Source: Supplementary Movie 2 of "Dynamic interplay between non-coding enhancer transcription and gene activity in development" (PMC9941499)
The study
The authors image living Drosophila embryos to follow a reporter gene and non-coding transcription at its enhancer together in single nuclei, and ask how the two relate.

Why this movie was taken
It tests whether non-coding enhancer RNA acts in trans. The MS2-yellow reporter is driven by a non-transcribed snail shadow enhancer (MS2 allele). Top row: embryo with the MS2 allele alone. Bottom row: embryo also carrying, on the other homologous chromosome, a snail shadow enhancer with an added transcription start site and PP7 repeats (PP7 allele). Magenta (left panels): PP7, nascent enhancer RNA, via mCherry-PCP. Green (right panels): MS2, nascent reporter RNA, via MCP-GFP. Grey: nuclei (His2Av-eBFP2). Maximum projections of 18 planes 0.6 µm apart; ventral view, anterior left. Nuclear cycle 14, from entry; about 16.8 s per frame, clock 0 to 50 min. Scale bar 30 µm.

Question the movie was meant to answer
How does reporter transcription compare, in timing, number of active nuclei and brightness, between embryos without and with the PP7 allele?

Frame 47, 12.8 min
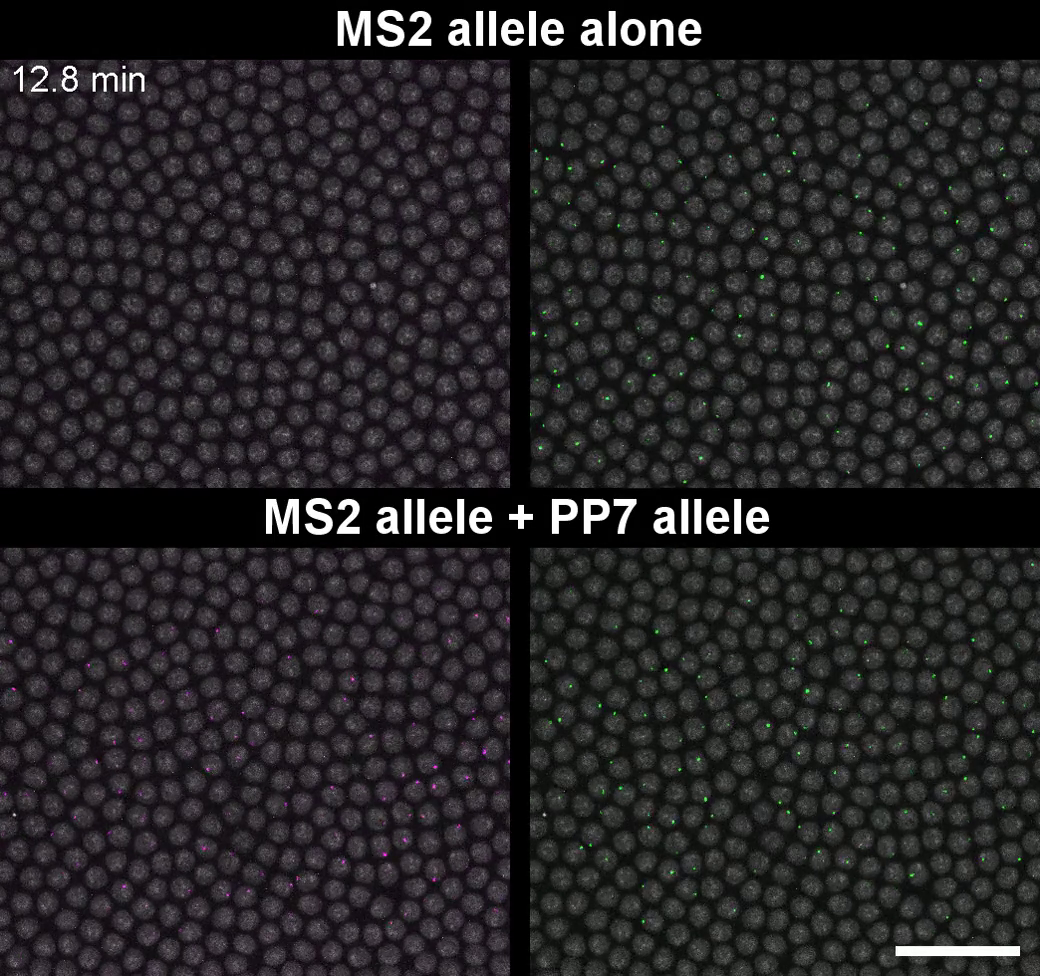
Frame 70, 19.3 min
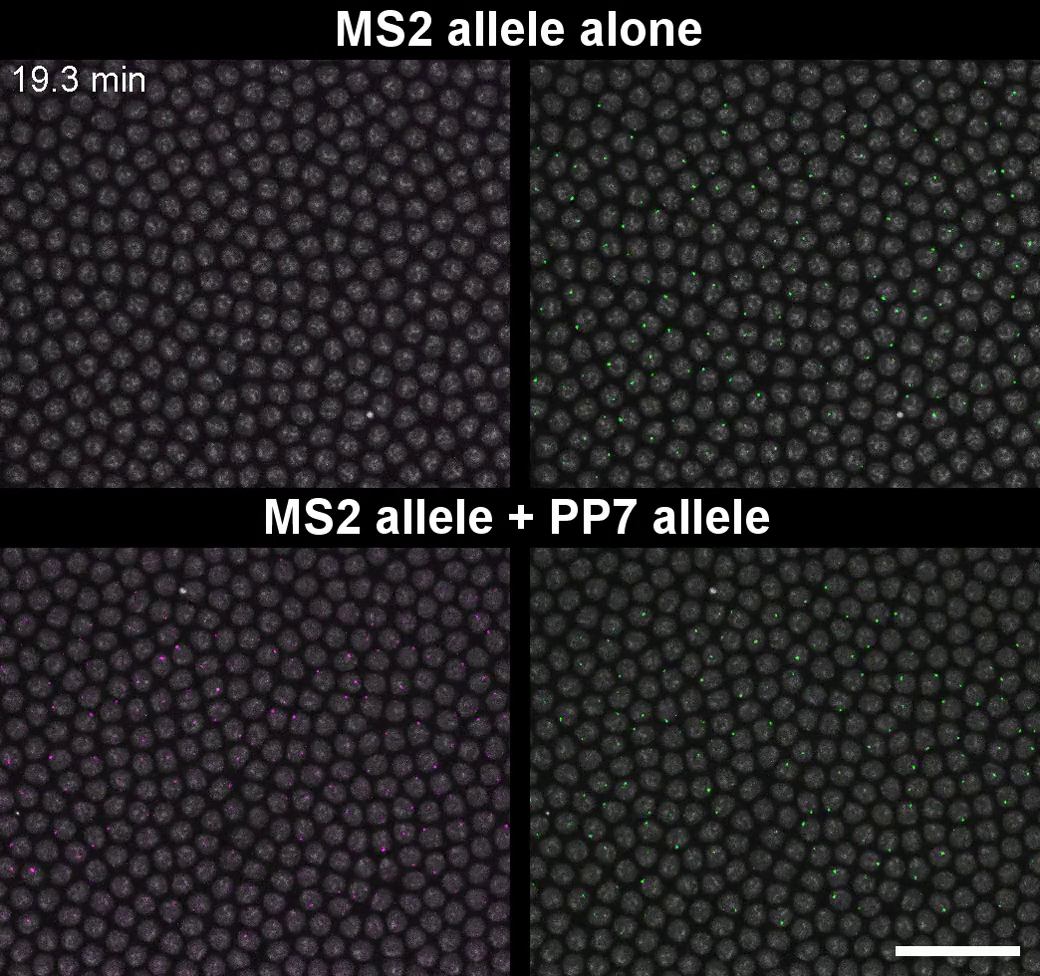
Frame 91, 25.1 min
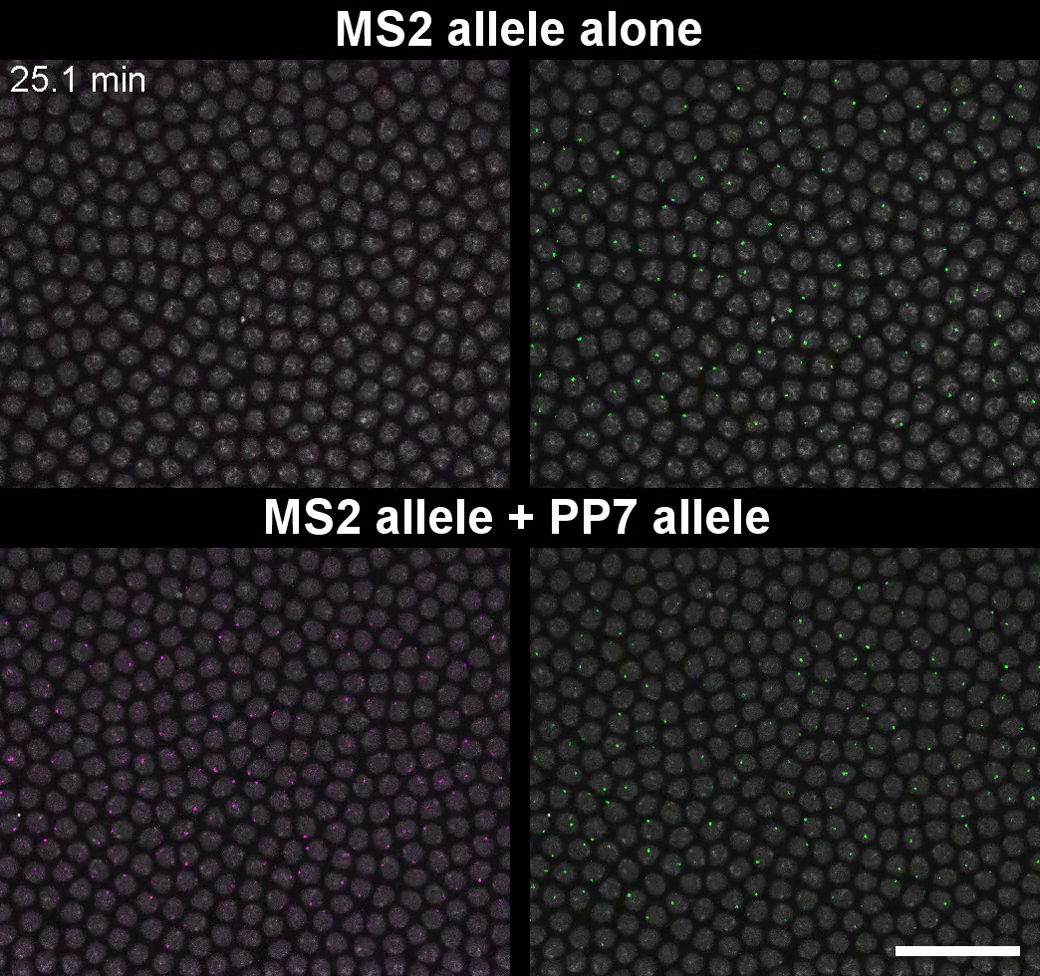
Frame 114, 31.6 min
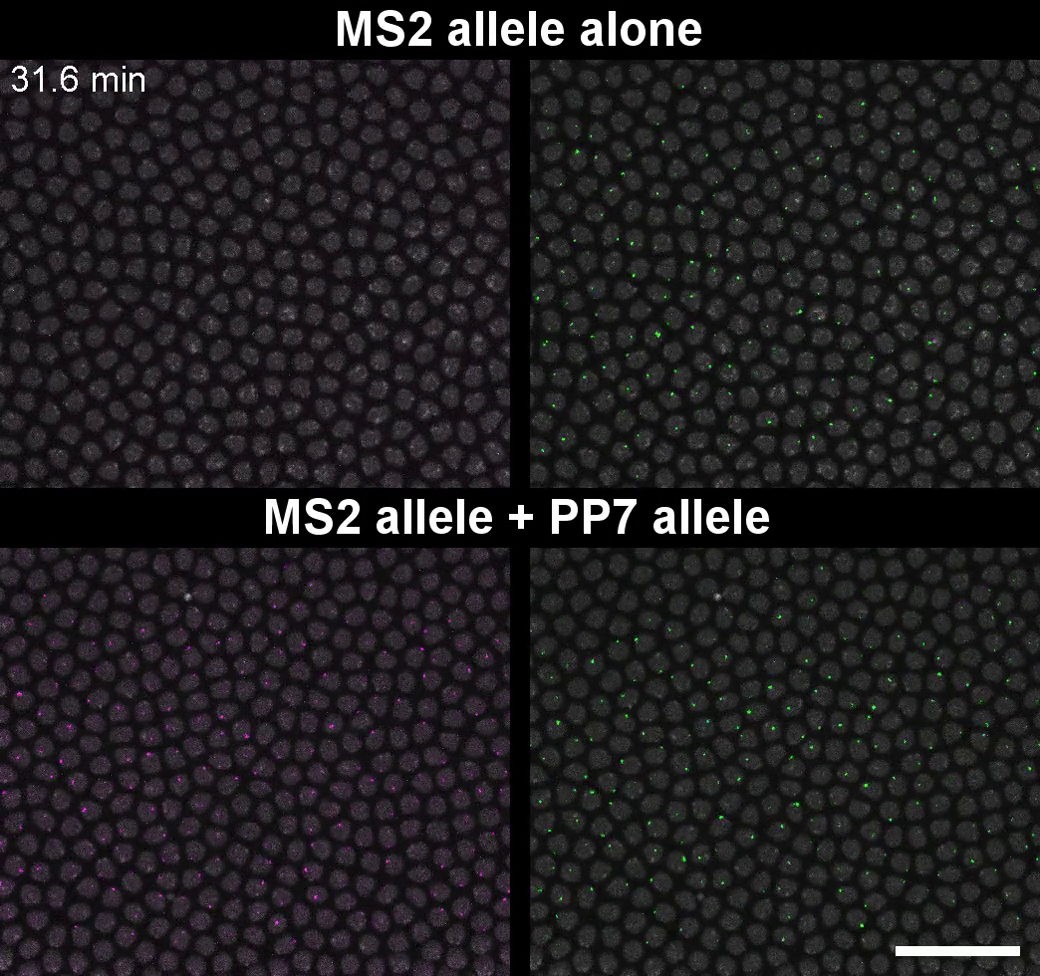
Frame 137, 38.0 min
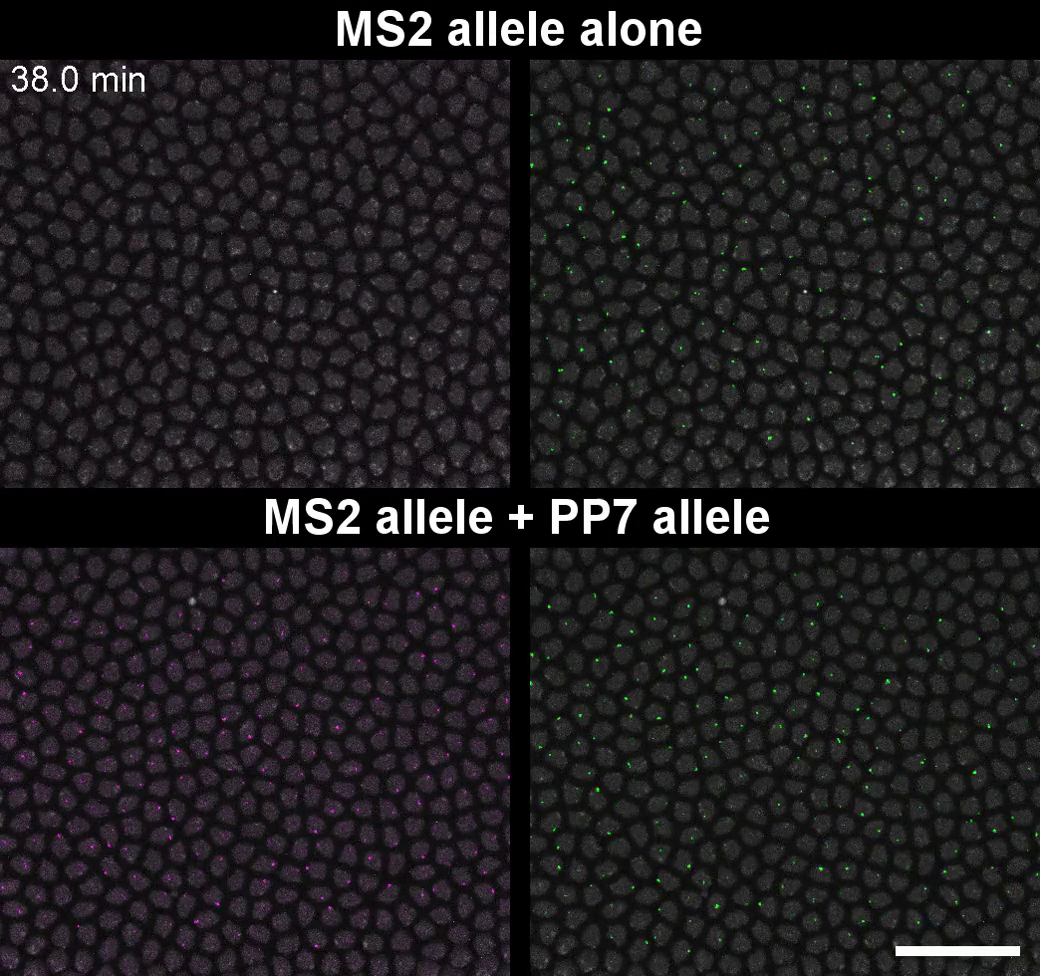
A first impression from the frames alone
Diffuse PCP accumulates only where enhancer RNA is made, and lingers as spots decline. Seen in frames: the PP7 panel of the PP7-carrying embryo gains a broad diffuse signal from about 13 min and keeps it late. The PP7 panel of the MS2-only embryo starts hazy and loses its haze. My notes place the gain inside nuclei and nearer the midline. Inference: enhancer RNA released from its locus may hold PCP in nuclei, giving a record of past enhancer transcription. Alternatives are slow mCherry maturation, a different PCP dose, or uneven illumination. If released RNA is abundant without touching the other allele, the no-trans-effect reading becomes stronger.

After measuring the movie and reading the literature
RNA-binding marker fills nuclei in one embryo
In the one filmed fly embryo carrying the separate PP7-tagged enhancer copy, the red RNA-binding marker slowly filled whole nuclei, most in regions and nuclei with the most past spot activity, whereas six other filmed embryos that also made PP7-tagged RNA showed almost no such filling; why is untested.

Nascent-RNA imaging normally reads only the bright spot at the gene. In the one PP7-allele embryo filmed, whole nuclei also fill slowly with the red coat protein. With grey histone subtracted and spots masked, nuclear PCP rises from 5.3 to 9.2 display units while cytoplasm falls from 5.7 to 3.8; the MS2-only embryo loses haze in both compartments. The PCP-only image shows filled nuclei. So the observation holds. Its cause is untested: no RNA was measured, and no second trans embryo or dose-matched control was available.

The filling looks partly like a record of past transcription. It crosses zero at about 15 min and plateaus at about 40 min, while the spot-on fraction slips from 0.57 to 0.45. It is strongest along the midline and somewhat toward the anterior. Nuclei with more past spot activity hold more late signal in spot-free frames (rho 0.52, n=249), and a weaker relation survives neighbour subtraction (0.23). It does not drop in 31 silences of about 8 min.

Other measurements cut against a private record. Neighbours predict a nucleus's filling as well as its own history (0.56); gain in frames 120-160 is unrelated to spots (rho 0.05); nuclei on in under 10% of frames still reach 3.20 (n=13), and under 5% reach 3.95 (n=5). A domain-wide contribution or sharing between nuclei is likely.

The first reader's rule, accumulation only where enhancer RNA is made, holds between embryos in one direction: 0 of 2 without PP7 transcription fill, but only 1 of 7 with it fills strongly; the other six gain at most 0.8 against 5.3. The most active inward nuclei hold 0.32, the least active here 3.92, so spot output alone is not the cause. The genotype differs in its stand-alone plasmid, built in an alpha-Tubulin 3-prime-UTR vector, and in maternal inheritance; whether the UTR also moved into the cis constructs is not stated.

The paper does not report this in the parts read; its analysis subtracts each nucleus's median, removing the signal. Nuclear eRNA in fly embryos is known from FISH (PMC13439931), and coat-protein background is a known hazard (PMC11701513). What is left as new is the live build-up in one embryo.

Most likely (55%), released PP7 RNA retains the probe in nuclei. If so, the no-trans-effect conclusion gains support, since MS2 output was unchanged (100% against 100%, Fig. 2g). Deciding tests: PP7 single-molecule FISH in trans and cis embryos, and nuclear medians in the three raw trans embryos.

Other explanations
1. Display scaling, bleed-through or uneven illumination (about 5%). Against: grey subtracted; nucleus and cytoplasm move in opposite directions in one panel; the gain relates to individual nuclei after neighbour subtraction. For: panels may be scaled separately; weak correlation with histone brightness (0.21).

2. mCherry maturation, PCP dose or late nuclear import (about 15%). For: in every tracked embryo D drifts up as haze fades (MS2-only -3.1 to -0.2); the trans mothers come from an extra cross, so a dose-matched control is missing. Against: no other panel exceeds +0.8 late; neither predicts dependence on spot history.

3. A ventral-domain factor raising nuclear PCP independently of PP7 RNA (about 20%). For: smooth midline gradient; neighbours predict as well as own history; nearly silent nuclei fill; late gain does not track spots. Against: absent in other ventral snail-domain embryos, including MS2-only, inward and outward; a neighbour-subtracted relation remains (0.23).

4. Many unresolved nascent sites or spot blur (about 5%). Against: filled nuclei, same curve in spot-free frames.

5. High PP7 output without special stability. Rejected as sufficient by the inward and outward comparisons. Late output does stay high in the trans genotype.

Why only this embryo, none separable here: a different 3-prime end (the stand-alone plasmid was built in an alpha-Tubulin 3-prime-UTR vector; cis versions use its XbaI fragment moved next to MS2-yellow, and the text does not say whether the UTR moved too); read-through or convergence in cis; maternal inheritance of the PP7 allele; one unusual embryo.

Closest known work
Nearest: PMC13439931 (opened at passages). FISH/HCR in Drosophila embryos reports eRNA as predominantly nuclear, and yellow RNA made without a promoter as nuclear and no longer cytoplasmic. Same: nuclear non-coding RNA from blastoderm enhancers. Differs: fixed tissue, no coat-protein accumulation or lifetime. What is left as new: a live, slow nuclear build-up of the coat protein related to past spot activity, present in 1 of 7 PP7-transcribing embryos.

PMC11701513 (opened at passages): MS2/PP7 toolkit; reports nonspecific nucleolar accumulation of nls-MCP, less obvious when transcription sites are present. Same: diffuse nuclear coat protein needs a no-loop control. Differs: that accumulation is non-specific.

PMC9311490 (title and abstract opening only): allele-specific MS2/PP7 imaging in homozygotes; related design, not about diffuse signal as far as read.

PMC5828394 (title and abstract opening only): levels and direction of Drosophila eRNA transcription; not live nuclear signal as far as read.

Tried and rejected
Histone bleed-through (grey subtracted); spot blur (spot-free frames); spot threshold (8 to 25 all give rho 0.52); scale-bar artefact (found in a check, nuclei removed). Output alone as the cause is rejected by inward and outward. A matching MCP effect for MS2 seemed present in a check (nuclear excess about 1 to 1.5) but vanished with stricter masking (late excess 0.06 to 0.26), so it is not claimed. Tests that came out against a purely own-nucleus record: nearly silent nuclei, neighbour prediction, late-window gain. First tracking run timed out with nothing saved; rerun in checks. The tandem, TSSweak, +TSS and BRE embryos were measured as panels, not tracked. Movies 5, 6 and 8 were not opened. Six literature searches found no report of this signal.

